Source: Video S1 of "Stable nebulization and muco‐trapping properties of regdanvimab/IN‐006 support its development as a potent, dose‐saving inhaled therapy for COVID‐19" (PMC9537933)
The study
The authors reformulate regdanvimab, a neutralizing antibody against SARS-CoV-2, as IN-006 for nebulized delivery. Among other tests, they track fluorescent virus-like particles (VLPs) in human airway mucus to ask whether the antibody affects their mobility.

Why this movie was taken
It shows the condition without IN-006, for comparison with a second movie in which IN-006 was added. The VLPs carry SARS-CoV-2 spike protein and a GAG-mCherry fusion, so the fluorescent spots report VLPs; they appear yellow-orange here. The mucus is fresh and undiluted, collected from extubated human endotracheal tubes. About 10 µl was placed in a glass chamber with VLPs and incubated at 37°C for about 30 min before imaging. No cells are filmed. In the paper's analysis the comparison mucus received a control antibody (motavizumab); the caption does not say whether it was added here. Single panel, 300 frames. The methods give 66.7 ms between frames; no clock or scale bar is visible.

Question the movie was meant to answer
How do the VLPs behave over time in human airway mucus when IN-006 has not been added?

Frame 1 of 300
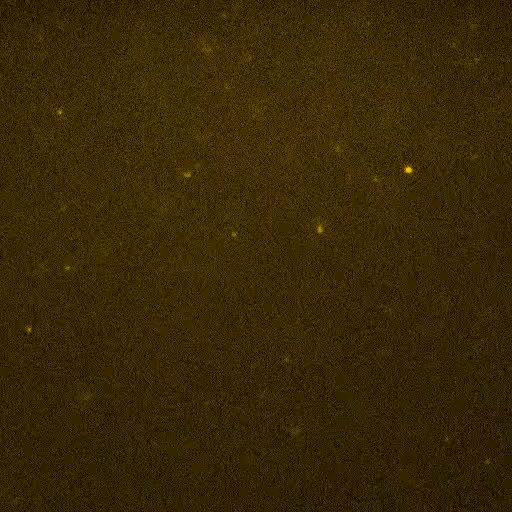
Airway mucus is a hydrated mesh of long, glycan-coated mucins, mainly MUC5AC and MUC5B, with fluid-filled pores between the strands. From other work, those pores are often wider than a coronavirus-sized particle of about 100 nm, so a virion that does not stick to mucins can diffuse through the fluid and reach the epithelium before cilia clear the mucus. IgG can change this: many antibodies coating one particle can each make weak, brief Fc-mucin contacts that together tether it to the mesh. The VLPs here display spike, the target of regdanvimab, over a GAG-mCherry core, and cannot replicate. Without IN-006, the movie tests how far the mucus itself restrains them; any motion should be thermal or bulk flow, since no cilia are present.

After about 30 minutes in the mucus, the VLPs are dispersed, with roughly twenty separate mCherry spots scattered through the gel and no large clumps. One spot far outshines the rest and is probably a small aggregate or a particle loaded with more GAG-mCherry. Fainter, blurred spots probably mark VLPs above or below the focal plane, so particles occupy the depth of the gel. A single frame cannot distinguish free from trapped VLPs; their paths must show that.

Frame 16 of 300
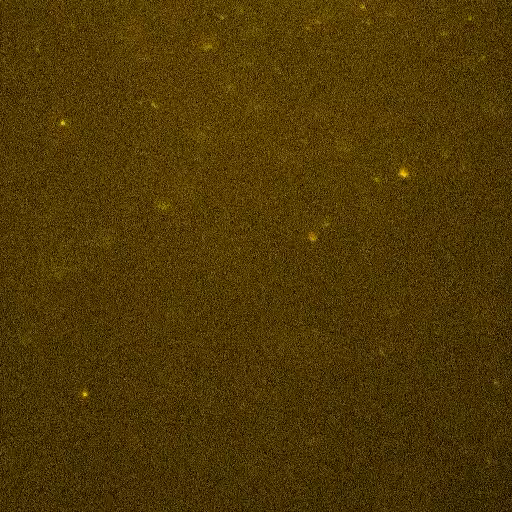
Many VLPs are already moving through the mucus within about one second, each on its own course, as expected if thermal motion is driving them through fluid-filled pores. Near mid-field, the brighter VLP shifts left while a fainter one that comes into focus above it shifts right, so the two draw apart; this argues against uniform flow of the gel carrying them all. Several weak VLPs vanish within a few frames and others appear, although neighbours stay visible, so bleaching is unlikely; they are probably diffusing in and out of the focal plane. One blurred spot low in the field sharpens and stays, supporting the earlier reading that such spots are out-of-focus VLPs.

Mobility is uneven. The brightest spot wanders only slightly, and a faint one beside it barely moves. An aggregate would diffuse more slowly, whereas a small particle that stays put may be held in a tight pore or by weak mucin contact. One second is too short to call either one trapped.

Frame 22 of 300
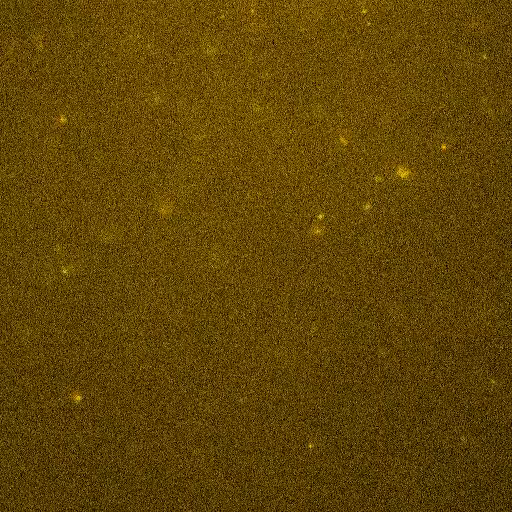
Over about 0.4 seconds the VLPs keep moving through the mucus in depth as well as sideways, so its pores appear open enough for many to diffuse. A VLP left of centre sharpens and then blurs again, one near the bottom appears, fades and returns, and two near the brightest spot come into focus. Recovery of signal cannot be bleaching and fits excursions through a thin focal plane.

Two neighbouring VLPs near mid-field shift relative to each other, one left and one right, so they are not a rigid doublet and probably sit in separate pores or fluid pockets. Lower in the field, another VLP drifts left, while the one at upper left barely shifts and blurs.

The brightest particle hardly moves sideways, yet its image broadens, most clearly early in the interval, so it probably still moves in depth. The faint VLP beside it remains nearly in place and is the better candidate for local restraint, though the interval is too brief to show binding.

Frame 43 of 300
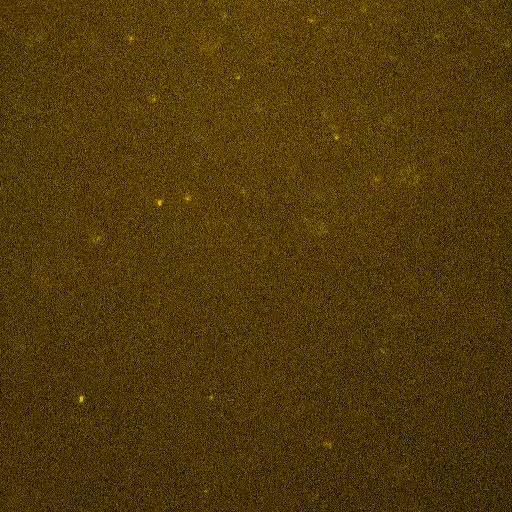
The VLPs keep diffusing through fluid-filled spaces in the mucus over these 1.4 seconds, and the brightest particle now proves mobile in depth too. It stays fairly compact for about a second, then spreads into a faint halo at almost the same lateral position. This supports the earlier suspicion of vertical motion and argues against firm tethering, even if it is an aggregate.

The two mid-field neighbours sharpen and blur at different times before both become diffuse, so focus drift or gel movement carrying them together is unlikely. The lower-left VLP blurs, then refocuses close to its starting place, an excursion rather than bleaching. The VLP near the left edge disappears while another enters focus above it.

The faint VLP beside the brightest particle still barely shifts, and another just above mid-field jitters locally. A tight pore or weak mucin contact could restrain them, but slow diffusion remains possible.

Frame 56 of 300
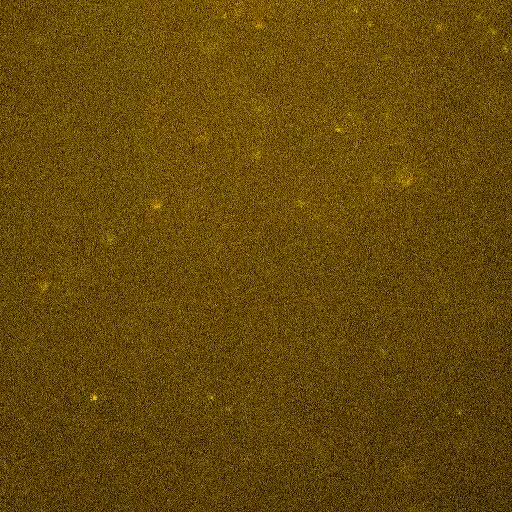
The mucus keeps letting most VLPs diffuse over these 0.9 seconds, but a clearer case of restraint now stands out. Low in the field, one VLP holds the same position and focus throughout, while the VLP to its left moves steadily toward it for about half a second and then nearly stops. So restraint differs over short distances in the gel. The fixed VLP could sit in a tight pore, stick weakly to mucins or rest on the glass; the one that slowed may simply be fluctuating.

Left of centre, two VLPs stay side by side until the right one loses focus about halfway through, lingers as a halo for about 0.3 seconds while its partner is still sharp, and is gone by the end as the partner blurs. The two leave focus at different times, so each is probably moving in depth on its own. Just below them, another VLP sharpens, shifts right and blurs again, while one near the left edge gains focus.

The brightest particle's halo tightens partly near its former position, supporting vertical excursions within a limited space. The faint VLP beside it still does not move sideways, though its signal weakens by the end.

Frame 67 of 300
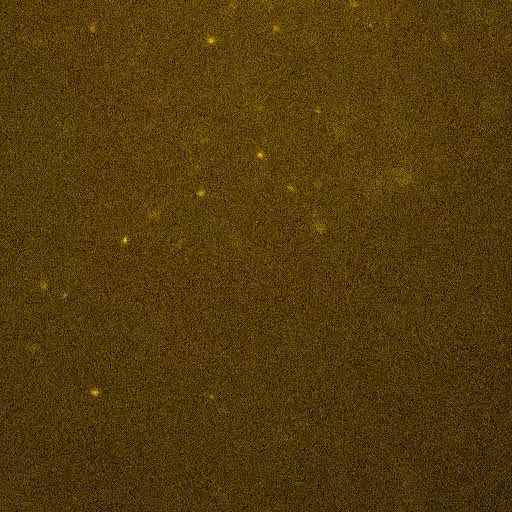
The mucus still lets VLPs move in depth over these 0.7 seconds, and the brightest particle shows it best: it comes sharply into focus about 0.3 seconds in, then spreads into a dim halo at almost the same lateral position. It is therefore not rigidly held, though the faint VLP beside it fades too, so a small local movement of the gel remains possible.

Left of centre, VLPs do the opposite. Three sharpen in turn; the lowest then drifts to the right, while one above them passes into and out of focus within about half a second. The fixed VLP low in the field stays in place and in focus, which argues against focus drift of the whole field; diffusion through fluid-filled pores fits better.

The VLP to its left, which slowed earlier, now stays nearly in place, blurring briefly and refocusing. Local restraint thus looks more likely than a momentary fluctuation, but a tight pore, weak mucin adhesion and contact with the glass remain indistinguishable.

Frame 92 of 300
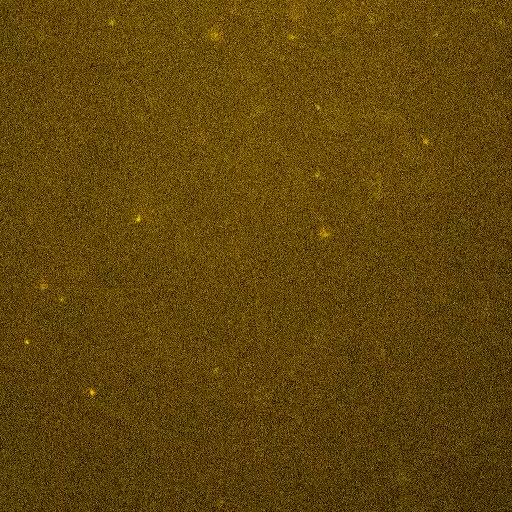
Over these 1.7 seconds, the mucus combines open spaces with pockets that keep some VLPs close to home. Left of centre, several VLPs each stay sharp for only a few tenths of a second: two that were bright at the start shift or blur and are lost, another comes into focus and is gone within about 0.3 seconds, and new ones replace them. This rapid turnover fits diffusion through fluid-filled pores in depth.

By contrast, a small VLP high in the field stays almost in place throughout, much as the faint one beside the brightest particle did earlier, so a tight pore or weak mucin contact is plausible for both. A particle well below it sharpens, then blurs again with little lateral shift, as if confined but not rigidly held.

Low in the field, the left VLP blurs or fades and refocuses at least three times near its starting place, while its right neighbour fades and probably reappears farther up. Neither now keeps both position and focus, so the earlier idea of firm attachment to the glass there weakens, and loose or temporary confinement fits better.

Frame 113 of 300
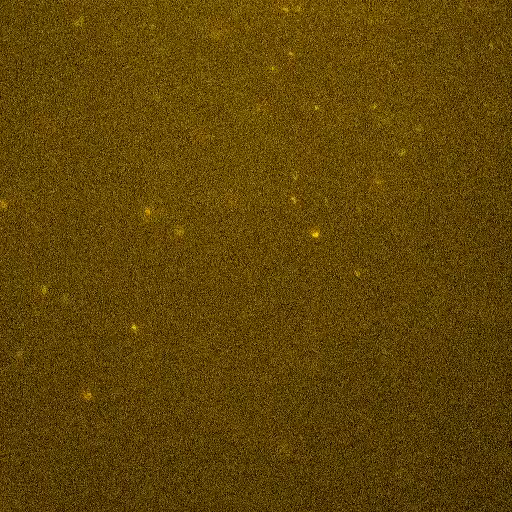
The mucus still lets VLPs diffuse in three dimensions over these 1.4 seconds, though some return to or stay in small pockets. The bright mid-field VLP fades out of focus within about 0.3 seconds, returns sharply about 0.8 seconds into the interval slightly to the left, and then stays in focus to the end. Such an excursion in depth fits a loosely bounded fluid space better than firm mucin binding, provided the returning VLP is the same one.

Left of centre, a VLP remains sharp while that one is lost, then blurs as it starts to reappear. These opposite changes argue against focus drift.

High in the field, the small VLP holds its place throughout, so a tight pore or weak mucin adhesion remains plausible. A VLP between it and the bright one disappears briefly, then probably drifts left and downward, showing that restraint differs between neighbours. Near the left edge, one VLP stays close to its starting place, although it blurs, while the one below it fades away. Low in the field, another VLP wanders several times farther than the held ones, blurring on the way, and comes back near its start, again suggesting loose confinement.

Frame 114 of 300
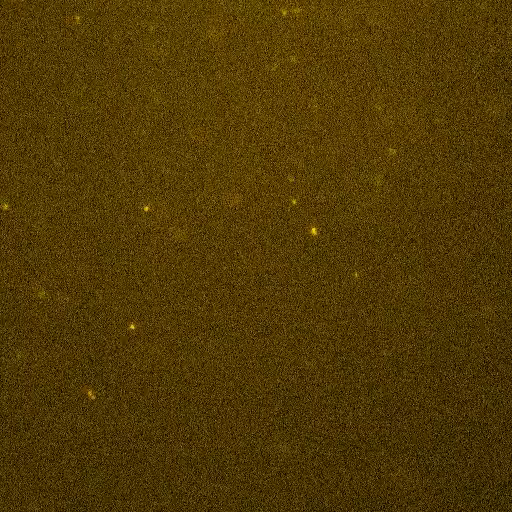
Thermal motion still drives the VLPs individually through the mucus, and this single step of about 0.07 seconds is too short to separate free diffusion from confinement. The bright mid-field VLP moves slightly upward while the one just above it moves slightly downward, and the left-edge VLP also shifts down as one farther right moves up. Such opposite small steps argue against flow carrying the gel as a whole.

The largest step is in the upper right, where a VLP probably jumps left by more than twice the distance most others move, consistent with an open fluid pocket. High in the field, another small VLP shifts downward and blurs, so firm mucin binding there is unlikely, though loose confinement remains possible. Several weak VLPs fade, but the whole image also darkens in this frame, so their loss cannot be read confidently as escape in depth.

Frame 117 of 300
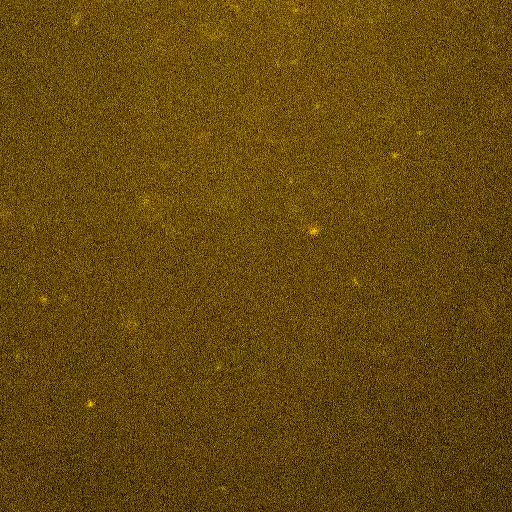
The VLPs keep diffusing independently through the mucus over these 0.2 seconds. Low on the left, one VLP sharpens and takes three similar steps downward, suggesting locally open fluid, though so few steps can line up by chance. Several others also shift down, but the bright mid-field VLP holds its lateral position and the VLP left of centre moves up before blurring, so uniform flow still does not fit.

Exchange in depth is quick: the VLP in the lower left blurs within one frame and stays blurred, while one nearer the left edge and another in the upper right sharpen. These opposite changes argue against a shared focus shift. The VLP just above the bright mid-field one is lost in the last frame, but the rising background may help hide it.

The upper-right VLP that had just jumped left now stays near its new place, drifting slightly down and back to the right. The weaker VLP above and to its right was already there before the jump, so it does not explain the step. One long step followed by small ones fits free diffusion better than a steady drift, though an exchange with a third VLP cannot be excluded.

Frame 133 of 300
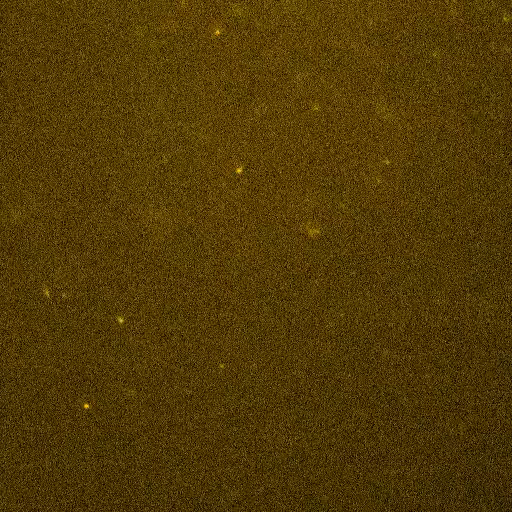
The mucus still lets VLPs wander through its depth while keeping some near home over these 1.1 seconds. The bright mid-field VLP blurs out of focus about halfway through, just as the VLP just above it sharpens. It then returns almost to the same place while that neighbour fades. Opposite focus changes so close together point to independent depth excursions within local fluid spaces rather than focus drift or gel movement.

The VLP low on the left also fades and refocuses close to its start, so the downward steps reported last time were probably chance and are weak evidence for open fluid. Above it, another VLP refocuses and drifts slowly left, so its blur was only temporary.

High in the field, the small VLP barely shifts throughout, strengthening the case for a tight pore or weak mucin adhesion. In contrast, two VLPs sharpen in the upper half within the last 0.2 seconds, although the image darkens, consistent with arrival from other depths.

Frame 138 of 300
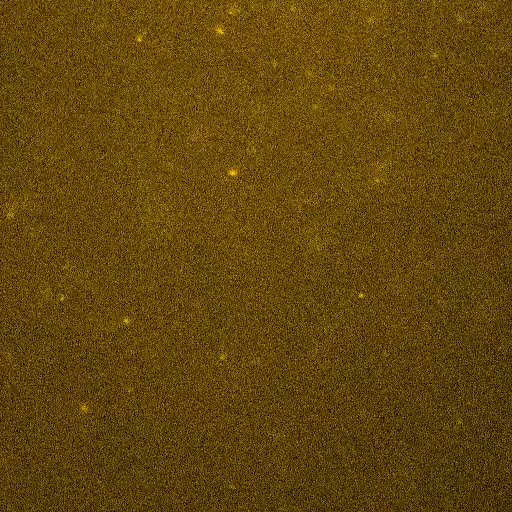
The VLPs keep wandering independently through the mucus over these 0.3 seconds, and changes in depth are faster than most sideways shifts. A VLP near mid-field briefly tightens, then almost vanishes within one frame, although the bright VLP to its upper left remains in focus. Meanwhile one right of centre sharpens over several frames with little lateral shift, and another near the top enters focus and drifts slightly downward. These opposite changes fit passage through fluid-filled spaces at different depths, not shared focus drift, though the brighter final frame may help reveal faint VLPs.

Low on the left, the VLP that had drifted left now blurs for one frame, refocuses and shifts right, so the earlier drift was probably random. Near the left edge, one of two neighbours blurs away while the other barely moves, again showing that mobility differs over short distances. The two VLPs that had just sharpened in the upper half remain visible with only small shifts; slow diffusion and loose confinement both remain possible.

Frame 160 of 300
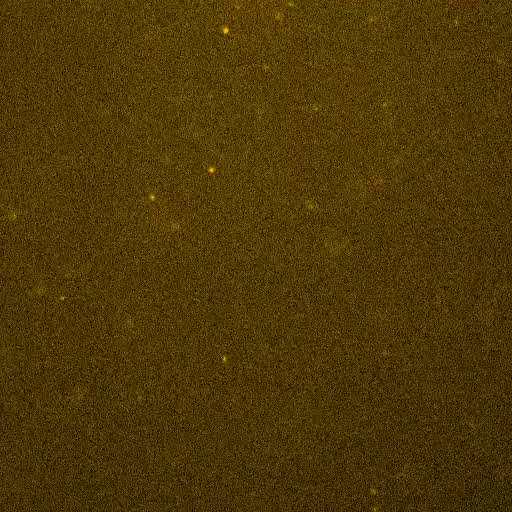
The mucus lets some VLPs roam over these 1.5 seconds while holding others close to home. The bright VLP that recently came into focus in the upper half blurs, then refocuses clearly farther left, with most of that shift in the first half second. A blurred VLP to its lower right drifts slowly right by a similar distance, so opposite motions again favour diffusion over flow. This blurred one is probably the mid-field VLP that had repeatedly refocused near its start; its fluid space is therefore probably wider than the small pocket suggested earlier, or it has passed into a neighbouring pore.

Other VLPs stay local. The small one low on the left keeps its position throughout despite changes in brightness, making weak mucin adhesion or a tight pore plausible. Its lower-right neighbour disappears, refocuses near its start about a second later, then blurs, fitting loose confinement. High in the field, the brightest VLP stays in focus but drifts slightly left, then right, so it is not rigidly fixed.

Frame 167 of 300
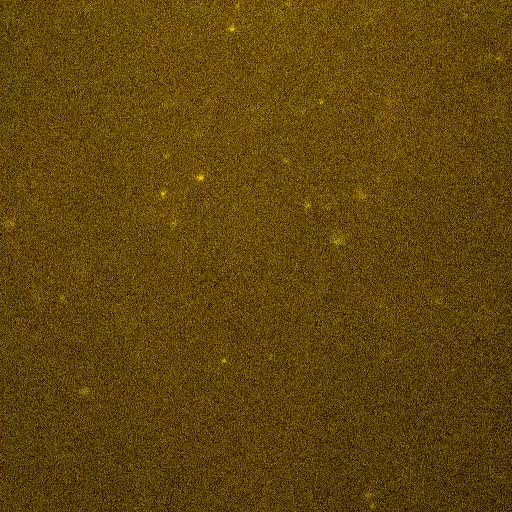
The mucus lets neighbouring VLPs diffuse independently over these 0.5 seconds. The bright mid-field VLP continues left and slightly downward, blurring briefly and refocusing, while the VLP to its left moves right, so their separation shrinks by more than a third. This probably reflects chance convergence rather than attraction, and opposing motion again argues against bulk flow. The bright VLP has now travelled many times farther than the VLPs that stay local, so one small pore does not hold it.

To its lower right, the diffuse VLP tightens within about 0.2 seconds, then spreads again with little sideways displacement, probably a brief pass through the focal plane. High in the field, the small VLP that had kept its place for several seconds broadens, and two spots then draw apart from its site, one up and to the right and one to the left. A second VLP had probably drifted over it, and whatever held the first may be reversible.

Below mid-field, one small VLP barely shifts, as does the one low on the left, although the latter blurs. A tight pore or weak mucin adhesion remains possible for both, but half a second cannot establish binding.

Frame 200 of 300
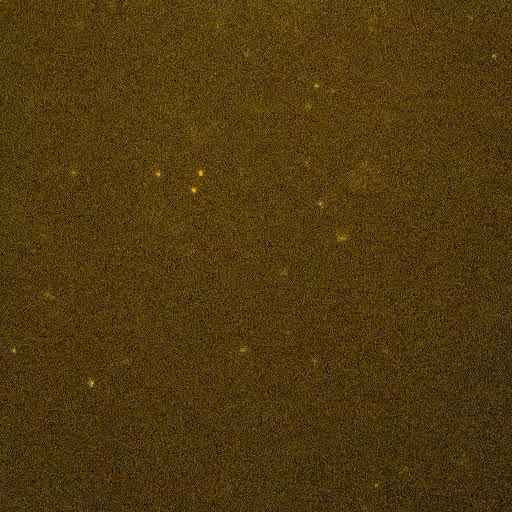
Mucus confines one VLP sideways here while others roam past it over these 2.2 seconds. The bright mid-field VLP stops its leftward travel and stays within a small area, so that earlier drift no longer suggests steady escape. Another VLP comes into focus to its lower right after about a second, then moves left until it lies almost directly below. The VLP to the left is lost for about 0.6 seconds, then one refocuses a little higher and stays close by. Chance diffusion through adjoining fluid spaces explains this gathering better than attraction, since the VLPs stay separate.

High in the field, the site where two spots drew apart is empty for a moment, then a small VLP occupies almost the same place within about 0.4 seconds and stays. Either the first VLP returned or another settled there, so restraint there may be a lasting property of the gel.

Right of mid-field, one VLP sharpens within 0.4 seconds and later spreads into a faint halo; the one below does the reverse, blurring first and tightening near the end. Low on the left, another sharpens, nearly vanishes and refocuses near its start, again fitting loose confinement.

Below mid-field, the small VLP stays put for about 0.7 seconds, then drifts right and upward as it blurs, and a VLP later refocuses a little farther right. It was therefore not firmly stuck to mucin.

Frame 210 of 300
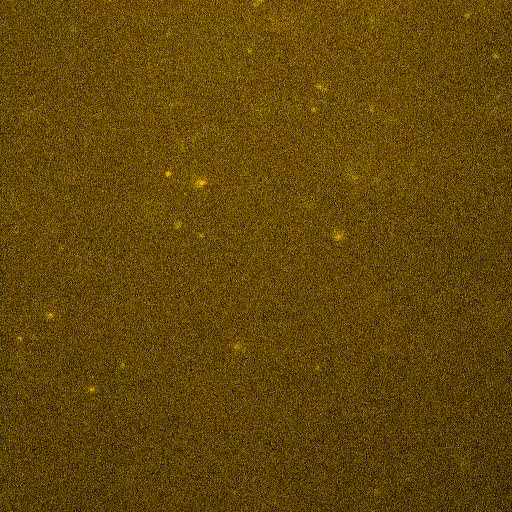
Two VLPs near mid-field have diffused close enough that their images can no longer be separated, though they may sit at different depths. The bright one and the one below it both dim within 0.2 seconds; the upper then refocuses while the lower becomes a halo beside it, and together they end as one broad spot. This is probably chance overlap or loss of the lower VLP in depth, not binding, but my remark that they stay separate no longer holds.

Right of mid-field, one VLP sharpens within 0.15 seconds, stays in focus for about 0.3 seconds, then blurs with almost no sideways shift. The one below does much the same, so a small local gel movement is possible; the mid-field pair blurs as these sharpen, which argues against uniform focus drift.

Lower left, one VLP moves downward several times farther than the neighbour below it, which stays local. Near the left edge, a second VLP enters focus as the first fades, so the apparent upward step is probably an exchange.

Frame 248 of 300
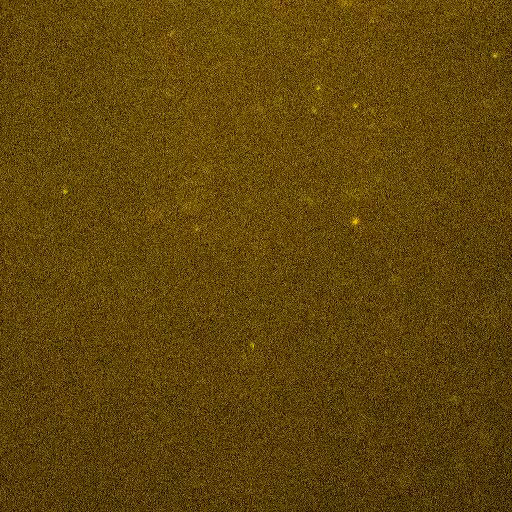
The mucus did not bind the mid-field VLPs together: over these 2.5 seconds the broad spot resolves into two touching VLPs within about 0.2 seconds, and by about 0.6 seconds one has faded while the other remains sharp below it. The left neighbour, blurred at first, then appears to refocus and drift in beside them. All have left focus by about 1.2 seconds, at different times, so chance overlap looks more likely than adhesion.

Right of mid-field, the lower VLP repeatedly blurs and refocuses while drifting right and up by similar amounts. It is sharpest when the one above is diffuse, so the shared local gel movement I raised earlier becomes less likely.

The mucus holds others far more tightly. High in the field, a small VLP barely moves while the one just above it blurs and refocuses, and a third enters focus nearby. Another near the right edge also stays put. A tight pore or weak mucin adhesion fits both. Low on the left, one VLP fades, flashes back into focus, then is lost again; it returns near its start at about 1.3 seconds, stays sharp for about 0.6 seconds and is lost within a frame, consistent with depth excursions in a loose pocket rather than bleaching.

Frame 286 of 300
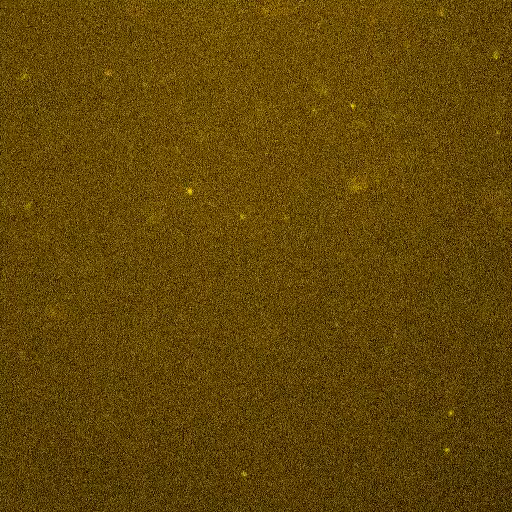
Held and roaming VLPs still share this mucus over these 2.5 seconds, as expected of a gel with uneven pores or patchy adhesion. High in the field, the small VLP stays in place, as it has for more than seven seconds since its site was last empty, and its neighbour to the right barely shifts. The VLP near the right edge also keeps its position, staying in view throughout, as it has for more than five seconds. These two long stays are the strongest candidates for a tight pore or weak mucin adhesion. The VLP above the small one gradually blurs without travelling far, so confinement need not be rigid.

Right of mid-field, the lower VLP is lost within about 0.9 seconds. The upper one tightens from a halo to a sharp, bright spot by about 2.1 seconds, then spreads again within 0.4 seconds near the same lateral position. This supports independent depth excursions over gel movement.

Near the left edge, a VLP wanders left and slightly upward before disappearing. Left of centre, a bright VLP appears within the last 0.4 seconds, probably from another depth.

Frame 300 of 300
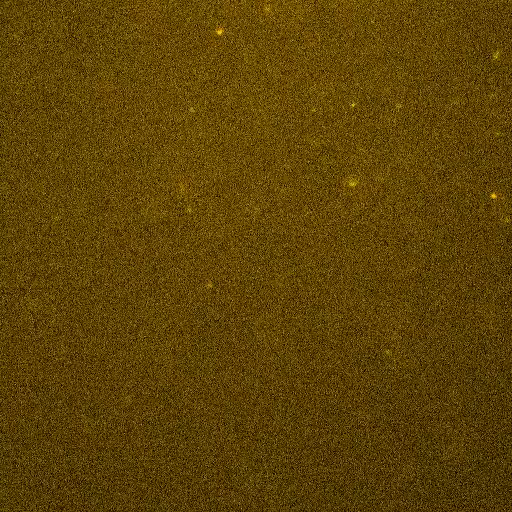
At the end of the movie the mucus still restrains VLPs unevenly: most keep diffusing while a few stay put. Over these 0.9 seconds, three sharp VLPs low in the field are lost within about 0.3 seconds, while others sharpen near the top and right edge, so exchange in depth continues without uniform focus drift or general bleaching. Left of centre, the bright VLP drifts slightly left and blurs; its lower-right neighbour sharpens, stays fairly local for about half a second, then is lost.

High in the field, the small VLP and its right neighbour barely shift, bringing their stays to about 8.5 and four seconds, and the VLP near the right edge also keeps its place. A tight pore or weak mucin adhesion still fits all three. The VLP right of mid-field again spreads and tightens near one lateral position, as if loosely confined.

Without IN-006, this mucus shows no progressive immobilization over 20 seconds. Any antibody effect must come from comparing tracked paths with the second movie.

